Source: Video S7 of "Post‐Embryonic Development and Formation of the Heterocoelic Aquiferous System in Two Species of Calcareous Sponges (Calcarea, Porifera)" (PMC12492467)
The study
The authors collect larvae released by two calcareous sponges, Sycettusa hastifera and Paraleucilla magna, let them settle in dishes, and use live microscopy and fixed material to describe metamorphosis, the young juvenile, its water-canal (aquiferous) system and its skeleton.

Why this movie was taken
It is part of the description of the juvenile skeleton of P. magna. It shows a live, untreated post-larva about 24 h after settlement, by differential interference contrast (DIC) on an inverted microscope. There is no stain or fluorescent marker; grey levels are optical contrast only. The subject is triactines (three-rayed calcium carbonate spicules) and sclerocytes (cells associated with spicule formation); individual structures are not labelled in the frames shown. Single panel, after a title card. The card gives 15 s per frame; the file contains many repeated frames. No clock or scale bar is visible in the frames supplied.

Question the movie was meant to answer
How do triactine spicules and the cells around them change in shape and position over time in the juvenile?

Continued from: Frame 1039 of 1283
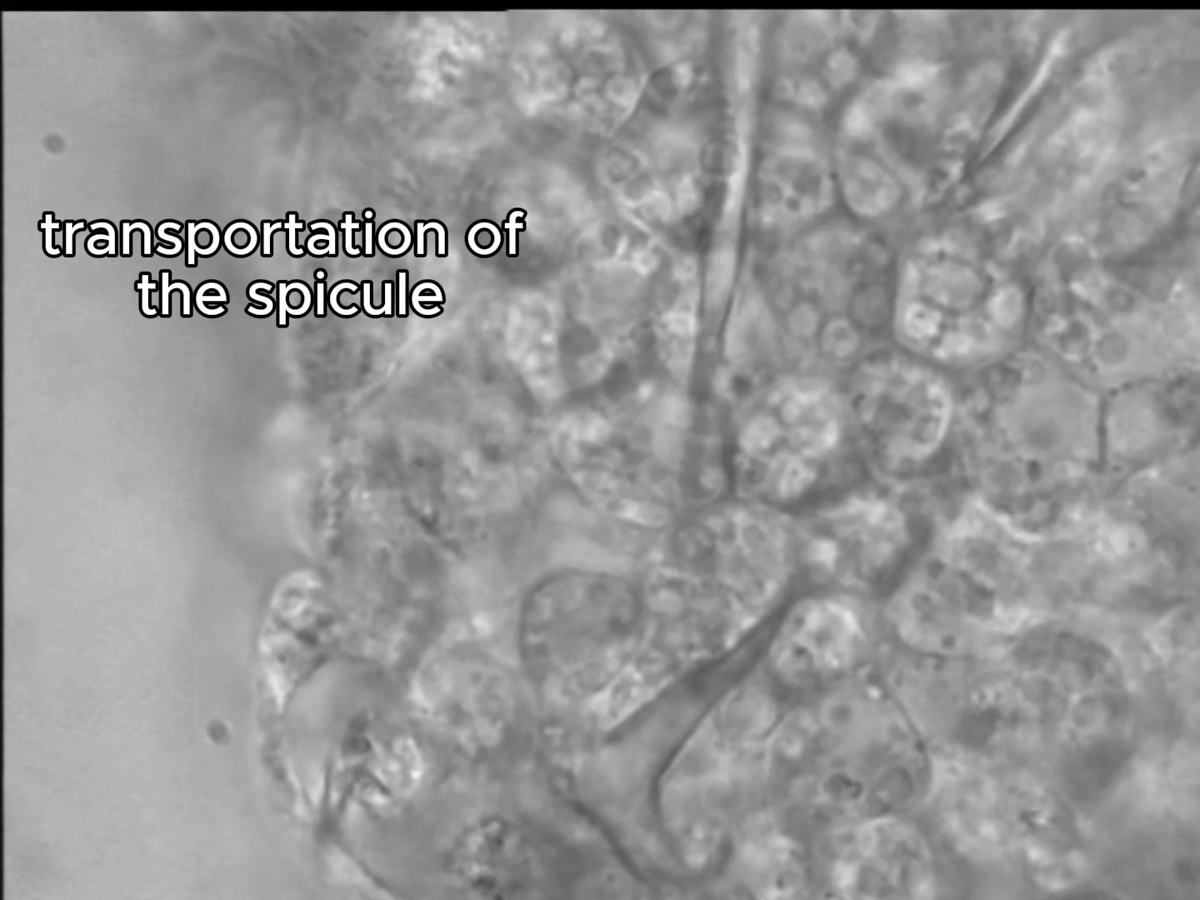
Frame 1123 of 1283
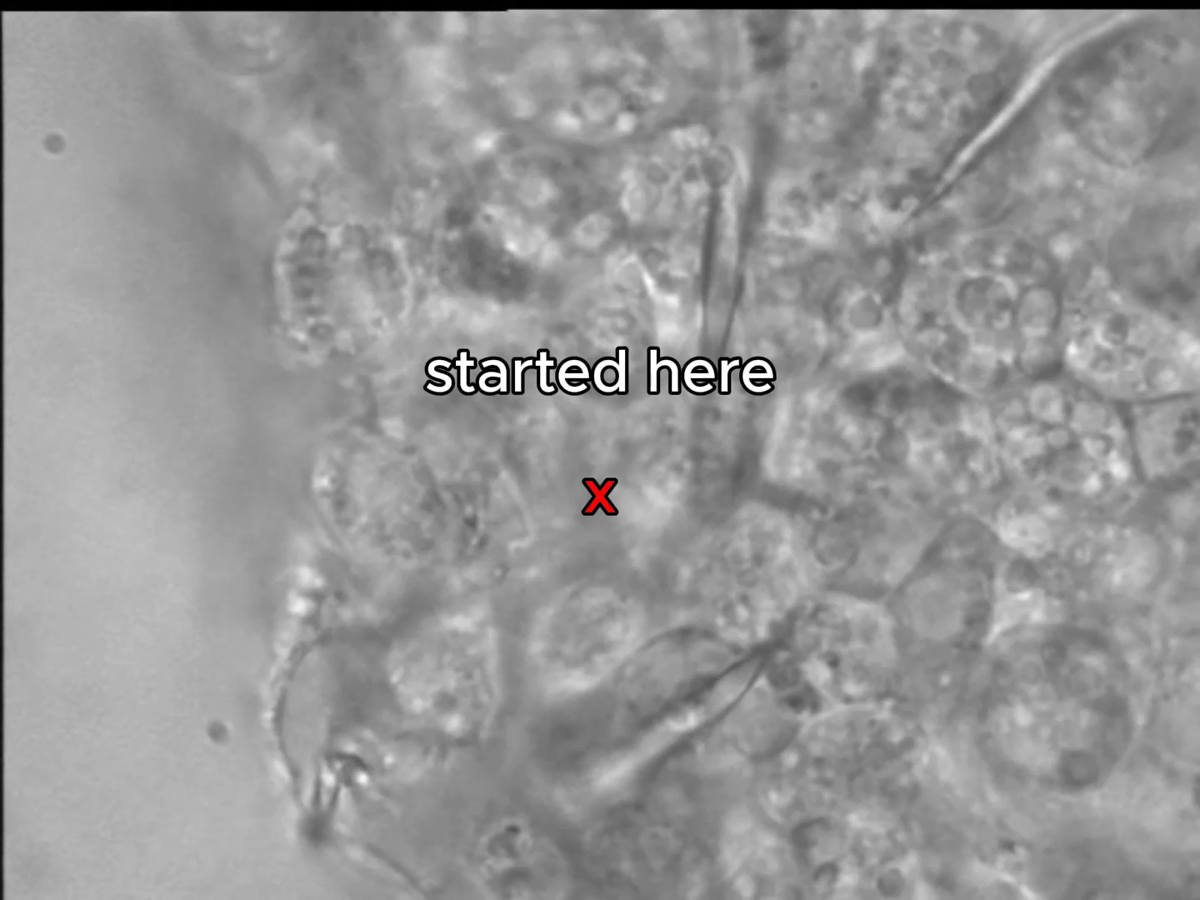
The sclerocytes and surrounding tissue have carried the triactine a net distance of two to three cell widths from where it began. The authors' "started here" cross lies between the body margin and the rod's end, while the triactine now lies well beyond it. The rod stayed nearly in place overall, so the earlier turns and reversals did add up to transport through the tissue. What drives it, sclerocytes crawling or neighbours pushing, remains unresolved.

Over this interval the triactine itself moves little. Its two short rays drop from view early, along with changes in nearby cell outlines, so a focus shift probably contributes, though tilt is also possible. The long ray swings by about ten degrees toward the margin-to-interior direction, and its shaft becomes a narrow, tapering spear without clear lengthening. A granular strip along its outer side opens late into a thin-walled, arched cell reaching its tip, a plausible sclerocyte that could serve either side or tip.

Near the margin, a short, dark-tipped streak between closely set parallel edges becomes clear between granular cells. It may be a very young spicule with its own sclerocytes, though cell borders could look similar. Farther inside, another slender spicule gradually shows more of its shaft and taper, probably by moving or tilting into focus.

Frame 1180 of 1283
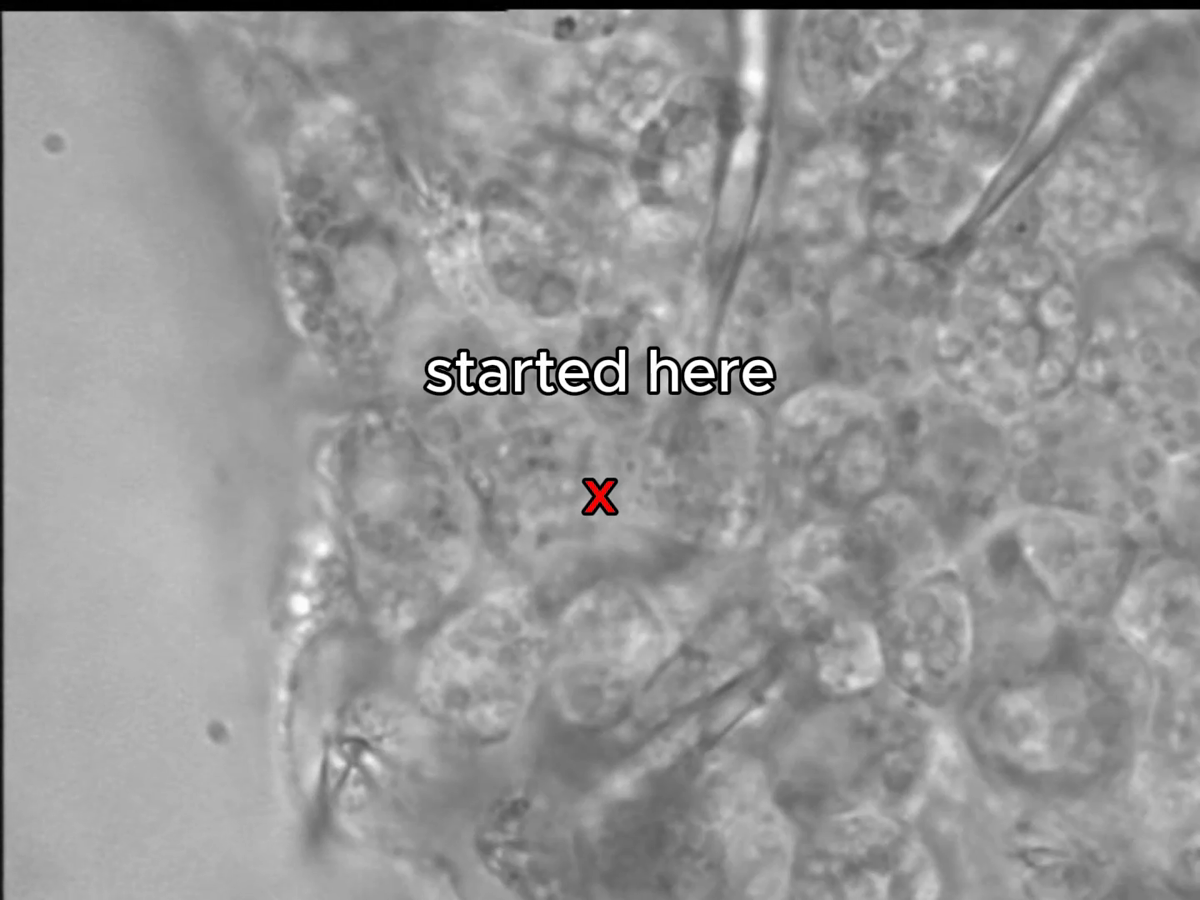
The sclerocyte complex now holds its triactine almost in place, while its cells and the neighbouring spicules keep adjusting. The long ray keeps nearly the same position and angle without lengthening, and the arched cell on its outer side flattens late into a narrow, straight-edged strip. This repeats the reversible bulging seen earlier, so its shape probably reflects a fluid cell fitting the mineral rather than a step in secretion.

The other slender spicule, deeper in the body, shifts gradually inward, more than the triactine does, and shows a broader shaft ending in a dark point. Local transport is likely, and the dark point could be a cell capping the tip, but focus may explain the apparent thickening. The rod's long dark extension fades as rounded cells appear there, which weakens my reading of it as a true tip; a sheath or an out-of-focus ray remains possible.

At the margin, a rounded granular cell stretches along the surface and reveals a smooth round area, possibly its nucleus, as a covering cell might while spreading.

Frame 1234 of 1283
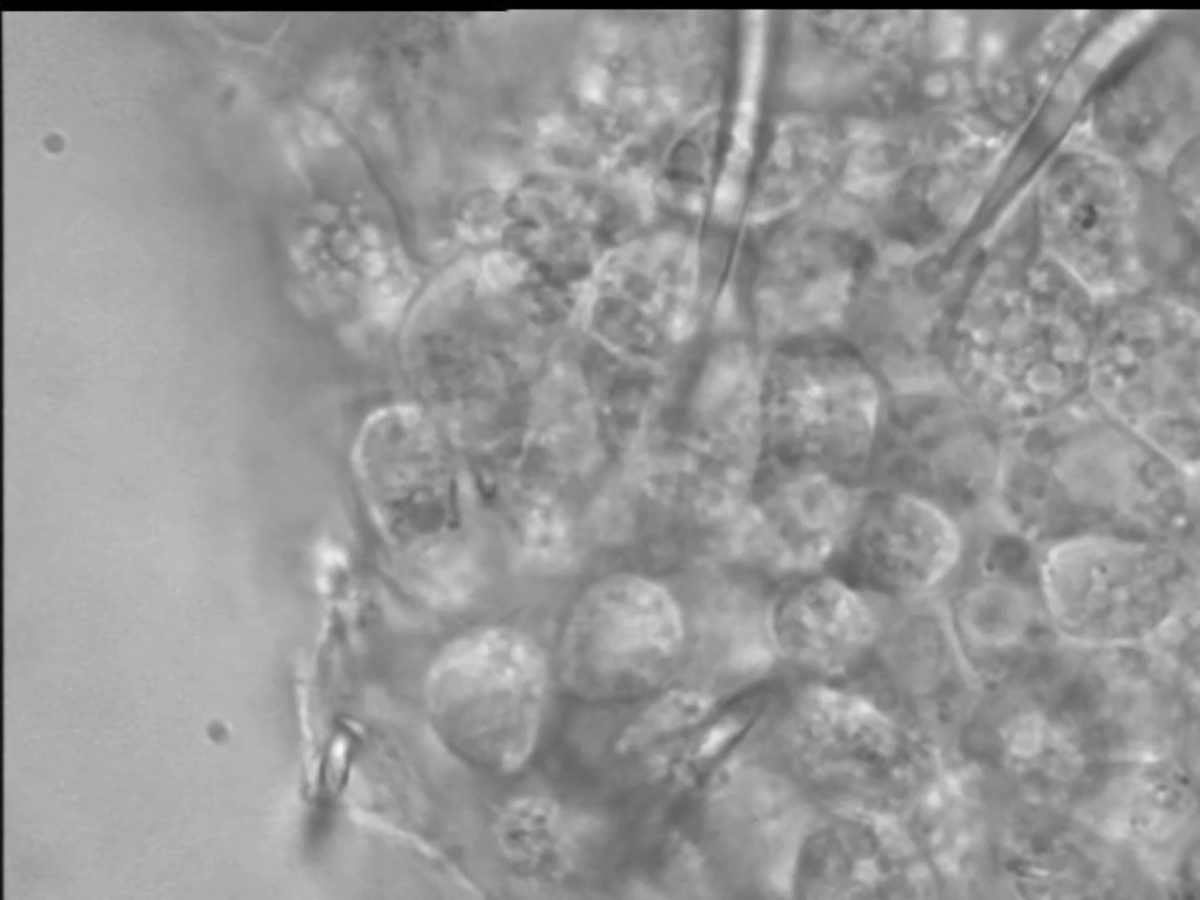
The triactine is probably tilting out of the focal plane while its tissue keeps rearranging. Its long ray changes from a two-edged spear to a short, bright, steeper sliver through the middle of the interval, as the base end fades while the tip end stays nearly in place. Loss of calcite that fast is unlikely, and many cells sharpen at the same time, so a focus shift may contribute. The arched cell on its outer side bulges once more, repeating its reversible shape change, then loses its outline.

Two granule-filled cells between the triactine and the margin gradually become rounder and smoother, one tapering at its inner end, as if less pressed by neighbours. At the margin, the clear space between the surface layer and the small spicule narrows, and the nearby edge draws inward until the layer lies close over the mineral, while the spicule's outer end stays at the surface corner. In an earlier-stage movie from the same study the authors label a clear gap beneath the covering layer as the subsuperficial space, so this is probably that space rather than a vacuole or the inside of one cell.

With the text gone, the rod's dark extension shows again between rounded cells, so its earlier fading was weak evidence against a true tip. The short dark streak between marginal cells persists, now beside a second parallel streak, which modestly supports a tiny new spicule.

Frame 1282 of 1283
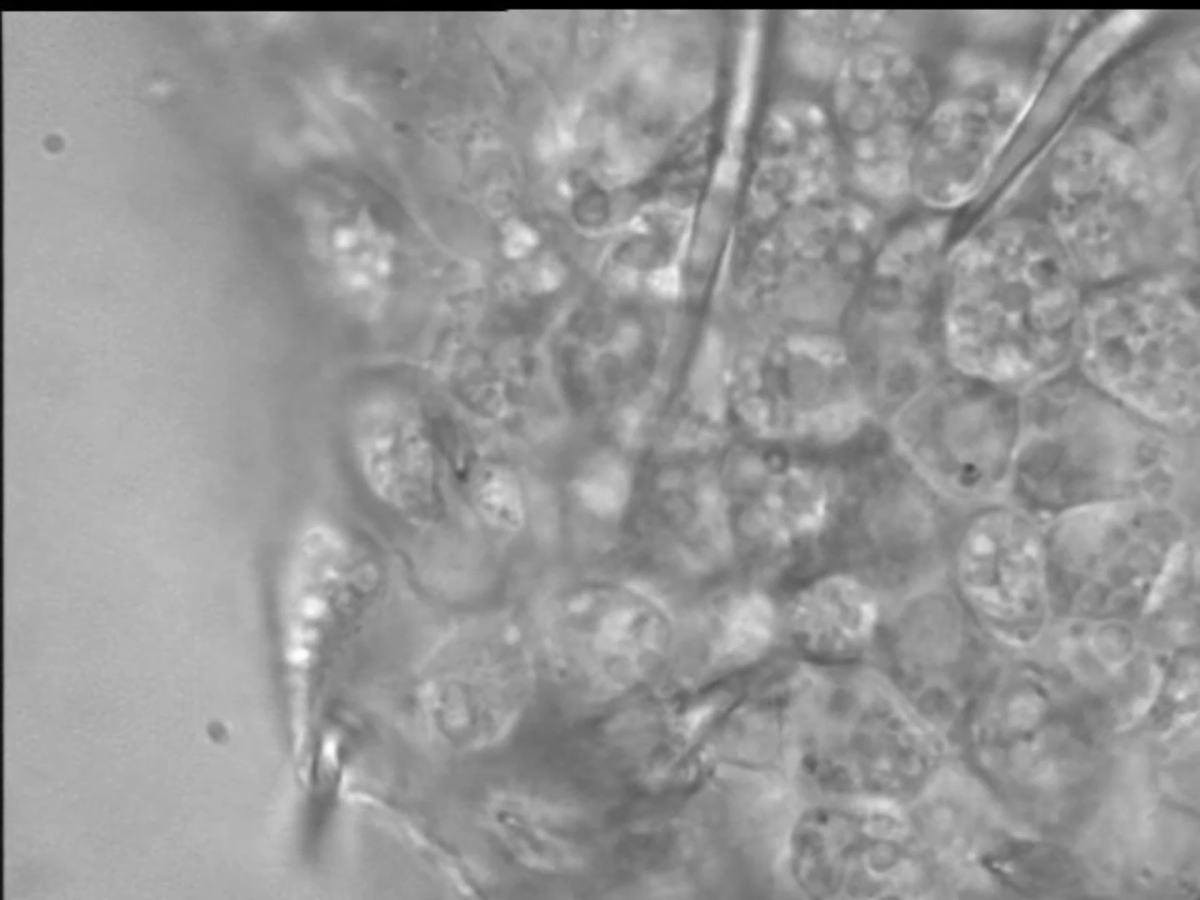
The sponge's sclerocytes and packed tissue are still reshaping around the spicules as the movie ends. The followed triactine keeps roughly its place, but its ray fades to a faint, broken streak, so tilt or focus outweighs any sign of growth in this last stretch.

Beside the small marginal spicule, a granular cell gradually swells into a teardrop whose narrow end reaches the mineral. Because it lies in the surface layer, it is more probably a covering cell drawn along the surface than a sclerocyte extending onto the spicule.

By mid-interval, the rod's dark extension reaches farther inward at a slight angle to the shaft, flanked by a pale strip that ends in a bright, rounded body. That bend favours a stretched cell or sheath over a straight tip, although a curved ray is possible. The dark streak between marginal cells persists as a sharp point, modestly strengthening the tiny-spicule reading.

Overall, the movie shows reversible sclerocyte shape changes, spicule transport, and a triactine whose visible long ray more than doubled early on and then changed little; what drives the transport is unresolved.

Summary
Sclerocytes work as a group that encloses a triactine; in other calcareous sponges, such groups secrete calcite into the enclosed space. Tissue is shown from frame 151. At the card's 15 s per frame that would be about 4.7 h, but in another movie of the study the clock advances two stated intervals per file frame, so I give frame numbers rather than times.

At frame 151, granular cells already surround a young triactine. Its visible long ray lengthens by about half to frame 331 and has more than doubled by frame 589, while the short-ray tips also spread early on; after that the length changes little. Tilt and focus affect single steps, but net growth is the best reading. Meanwhile the spicule turns by about seventy degrees between frames 331 and 523 as its cells bulge, flatten and slide against it, and the body margin draws in by more than a cell width (331–589).

The complex turns about twenty-five degrees more before frame 679, swings back about twenty by 901, then drifts with the margin. By frame 1123 it lies two to three cell widths from where it began. The triactine fades by frame 1282, probably through tilt or focus. The forces moving it remain unknown.

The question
The movie answers this largely. Position is clearest: the triactine and its attached cells rotate repeatedly (frames 391–523, 679, 901), and the starting mark at frame 1123 shows net transport past a nearly stationary rod. Cell shape change is also clear: the cell between the short rays flattens by 475, bulges by 589, collapses by 679 and reopens by 754. Spicule shape changes from a compact triangle to a triactine with one long, tapered ray (compare frames 151, 331, 523 and 589), but without depth or scale the true growth rate is unmeasured. The movie does not resolve cell number, founder and thickener roles, or mineral deposition itself.

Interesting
1. The cell between the short rays repeatedly bulges and flattens (frames 475–754). It may be regulating fluid or volume, or simply being squeezed during rotation. The shape change is fairly certain, its function unknown. Membrane dye with calcein in 3D time-lapse could test whether bulging accompanies mineral addition.

2. The triactine turns in different ways. Between 589 and 679 base and tip move opposite ways by similar amounts, so it pivots about mid-ray; between 805 and 853 it turns back with its base nearly fixed. Changing grip by its sclerocytes could cause this, as could pushing neighbours. I am fairly sure of the difference, less of the cause. Tracking cells in 3D before and after washable actomyosin inhibition, then locally ablating sclerocytes or neighbours, could separate these.

3. A small marginal spicule is carried inward with the retracting surface layer (frames 331–589); by frame 1000 a ray beside it meets a corner of the surface, and by 1234 the clear space above it, probably the subsuperficial space, has narrowed. The skeleton may be starting to prop up the covering layer; confidence is low because focus changes. Longer 3D imaging, then electron microscopy of the same spicule, could show whether it becomes exposed.

